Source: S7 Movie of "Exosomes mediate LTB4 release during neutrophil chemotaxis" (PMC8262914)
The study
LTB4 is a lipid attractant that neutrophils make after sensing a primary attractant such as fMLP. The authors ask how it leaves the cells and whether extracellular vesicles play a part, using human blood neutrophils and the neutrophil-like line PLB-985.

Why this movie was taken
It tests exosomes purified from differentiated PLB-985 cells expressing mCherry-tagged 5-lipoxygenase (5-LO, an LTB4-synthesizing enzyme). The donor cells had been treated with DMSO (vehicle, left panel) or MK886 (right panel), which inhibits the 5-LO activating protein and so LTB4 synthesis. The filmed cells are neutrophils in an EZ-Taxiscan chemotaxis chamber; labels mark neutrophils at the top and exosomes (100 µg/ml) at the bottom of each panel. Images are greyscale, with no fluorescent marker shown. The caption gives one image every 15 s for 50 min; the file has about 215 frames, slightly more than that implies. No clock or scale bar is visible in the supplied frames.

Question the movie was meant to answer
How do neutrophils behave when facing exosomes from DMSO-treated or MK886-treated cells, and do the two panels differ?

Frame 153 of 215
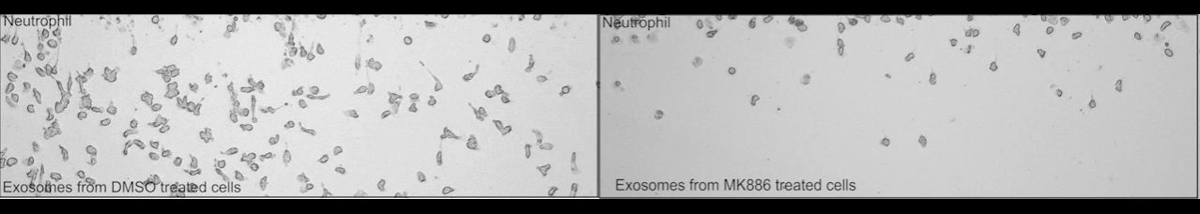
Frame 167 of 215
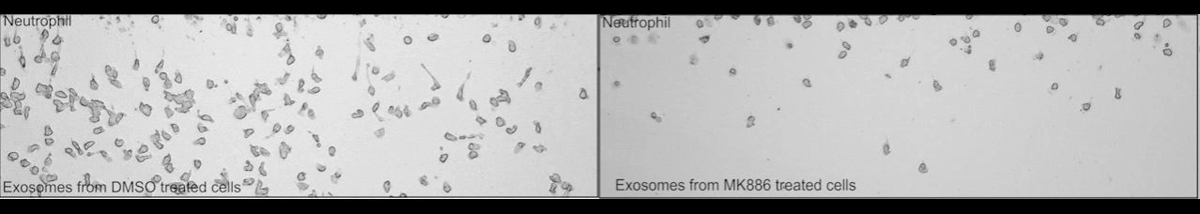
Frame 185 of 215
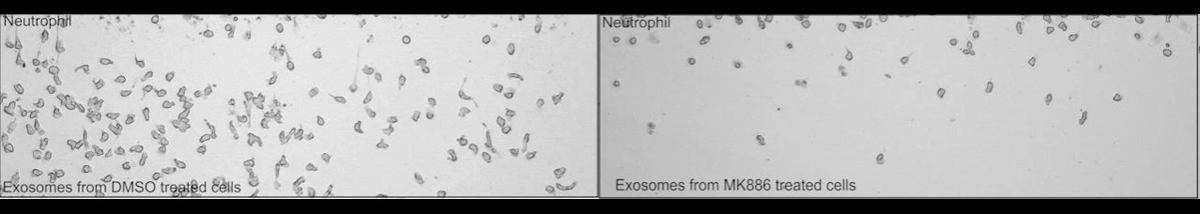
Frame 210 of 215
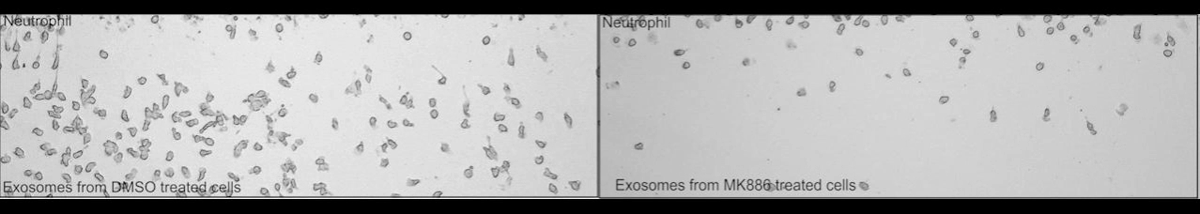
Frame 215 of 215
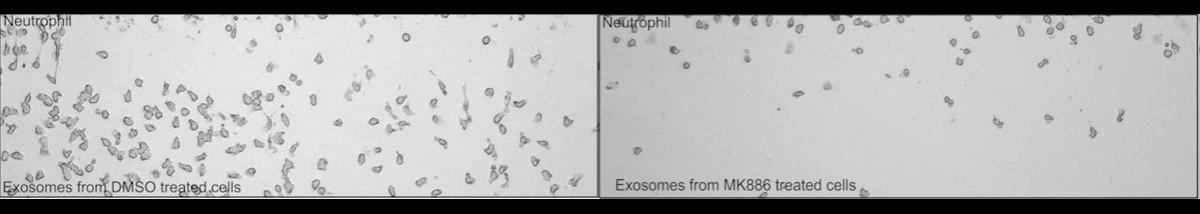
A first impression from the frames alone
A latecomer crosses the cleared zone fast, then stalls at the crowd's rear. One neutrophil appears on the start side at frame 184 and moves almost straight toward the exosomes. It gains roughly five cell lengths by frame 202, then meets a neighbour at the rear of the crowd, after which what appears to be the same cell gains only about one more by frame 215. Its pace is close to that of the early leaders, at a time when the crowd ahead barely drifts. Late slowness is therefore unlikely to be a global loss of motility or of all cue. Inference: the crowd may flatten the gradient locally by consuming or emitting LTB4, it may itself be the attractor, or it may simply block the way.

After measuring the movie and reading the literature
The latecomer never stalled: two cells were confused
A neutrophil that sets out late does run straight across the emptied zone, but it then slips past the neighbour it touches and keeps running into the crowd; the "stalled" cell was the neighbour, which had hardly been moving beforehand.

What cannot be decided comes first: the movie holds no measurement of LTB4, no receptor block and no low-density repeat, so no cause is tested. This is one cell in one movie.

The first reader saw a late neutrophil race over the emptied zone and stop at the back of the crowd, and built three ideas on the stop: a gradient flattened by the crowd, the crowd as attractor, or a traffic jam. The race is real. The stop is not.

The cell appears at the starting edge about frame 176 and goes almost straight toward the exosomes, 57 pixels between frames 184 and 202, at 3.2 pixels per frame, as fast as the fastest early leaders, while the crowd drifts at about 0.3. At frames 202-204 it touches a neighbour. Frame by frame, it slides down the neighbour's right side, separates at 205 and runs on into the crowd to y=133, at 3.5 pixels per frame on average, easing to about 2.7 in the last few frames. The neighbour had crept at about 0.3 for 20 frames before contact and goes on creeping; sampled sparsely, it looks like the newcomer at rest. An unseeded tracker recovers one 40-frame track, and 32 of 32 linking variants follow the runner past the neighbour. A dark particle disappears from the glass as the runner passes, and a dark knob then rides on its rear.

So this event gives no support to blocking, flattening or attraction. Nor does it refute them for other cells. Counting one event per track, fast cells with a neighbour just ahead slow more than the rest in both exosome panels that could be tested (S7 DMSO and S5), but not in the LTB4 panels. In S7 a neighbour behind is accompanied by much of the same slowing, so tracking errors or crowd depth may account for it; in S5 the contrast rests on 13 control events. That weak lead is separate from the reader's cell.

The runner is an exception: of 31 late advancing tracks, 27 are slow and two are fast, the second losing clear identity in a clump. That late slowness is not universal survives, on one clear cell. The DMSO panel also skips time between frames 152 and 153.

The paper uses S7 only to say MK886 exosomes attract weakly; Fig 3, Fig 4 and S3 Fig plot none of its tracks. The nearest published idea, depletion leaving followers undirected (PMC4794234), is not what this cell shows. Low interest: mistaken identity, with an ordinary fast cell underneath.

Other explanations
1. Neighbours slow cells (block or local flattening). Contradicted for this cell, which goes ~40 px past the rear. But a population test came out partly AGAINST a blanket denial. With one event per track and splice windows excluded, the after/before speed ratio of fast cells with a cell just ahead versus all others is 0.56 (n=33) vs 0.81 (n=86) in S7 DMSO, difference 95% interval -0.50 to -0.06; 0.58 (28) vs 0.83 (60) in S5 exosomes, -0.39 to -0.06; 0.90 (51) vs 0.88 (102) in S5 LTB4, -0.08 to 0.12; 0.67 (14) vs 0.75 (11) in S6 LTB4, -0.21 to 0.07. S6 exosomes had no contact events. The earlier overlapping-window version showed less. Control for tracker swaps, a neighbour behind only: S7 DMSO ahead minus behind -0.44 to 0.17, not separated; S5 exosomes -0.59 to -0.08 with only 13 behind-events. So in S7 the slowing may be crowding of tracks and not a real effect; in S5 exosomes it is suggestive. Time, depth and density are not matched. As the explanation of the claimed stall: ~3%.
2. Crowd consumes the LTB4 gradient at its rear: the cell keeps its heading inside, so it would have to coast on persistence. LTB4 was not measured. ~3% for this event.
3. Crowd is the attractor: predicts stopping on arrival; it does not stop, though the late slowing to ~2.7 px/frame is unexplained. ~2%.
4. Global fading of gradient or motility: the crowd slows in both halves. One clear runner shows motility loss is not universal; population cause undecided.
5. The reader's own refuter, slow late entrants: of 31 late tracks starting at y<95 and advancing >=18 px, 27 move at <=1.3 px/frame (median 0.73) and 2 exceed 2; 112 late tracks start there in all (tracks, not unique cells). So the fast crossing is an exception. The second runner, f153 (303,52) to f183 (299,127), passes others at ~2.5 px/frame until its identity is unsure in a clump.
6. Splice: the DMSO panel jumps between f152 and f153 (left difference 9.9 vs ~4.5; right 1.9 vs 1.4-2.0), so time is missing on the left. It precedes this event.

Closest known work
PMC4794234 (passages opened): Dictyostelium in self-generated folate gradients; front cells are directed, cells behind the dense wave undirected because the wave removes attractant. Same: a dense group lies between trailing cells and source. Differs: here one trailing cell runs straight up to and through the group; attractant is imposed exosomes. PMC8262914 (opened): same assay, population averages only. PMC7066204, PMC13061319 (self-generated gradients) and PMC7372224 (LTB4 swarming): search abstracts only, not opened. Searches on overtaking/crowding and fast/slow neutrophils gave no match in the listed openings. Left as new: nothing established; one overtaking cell is an anecdote.

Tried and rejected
Drift or frame duplication: none found. Tracker swapping on this cell: 32 linkings. Late entrants as a fast class: rejected, 2 of 31. 'Contact has no effect on speed': my first reading from overlapping windows; withdrawn after one-event-per-track analysis, then found not separable from the neighbour-behind control in S7. My first draft said nearly half of the fast late windows came from this cell; the recount is 6 of 18. A check returned nothing and was rerun. S6 exosomes, S6 LY and S7 MK886 had no contact events and are uninformative.

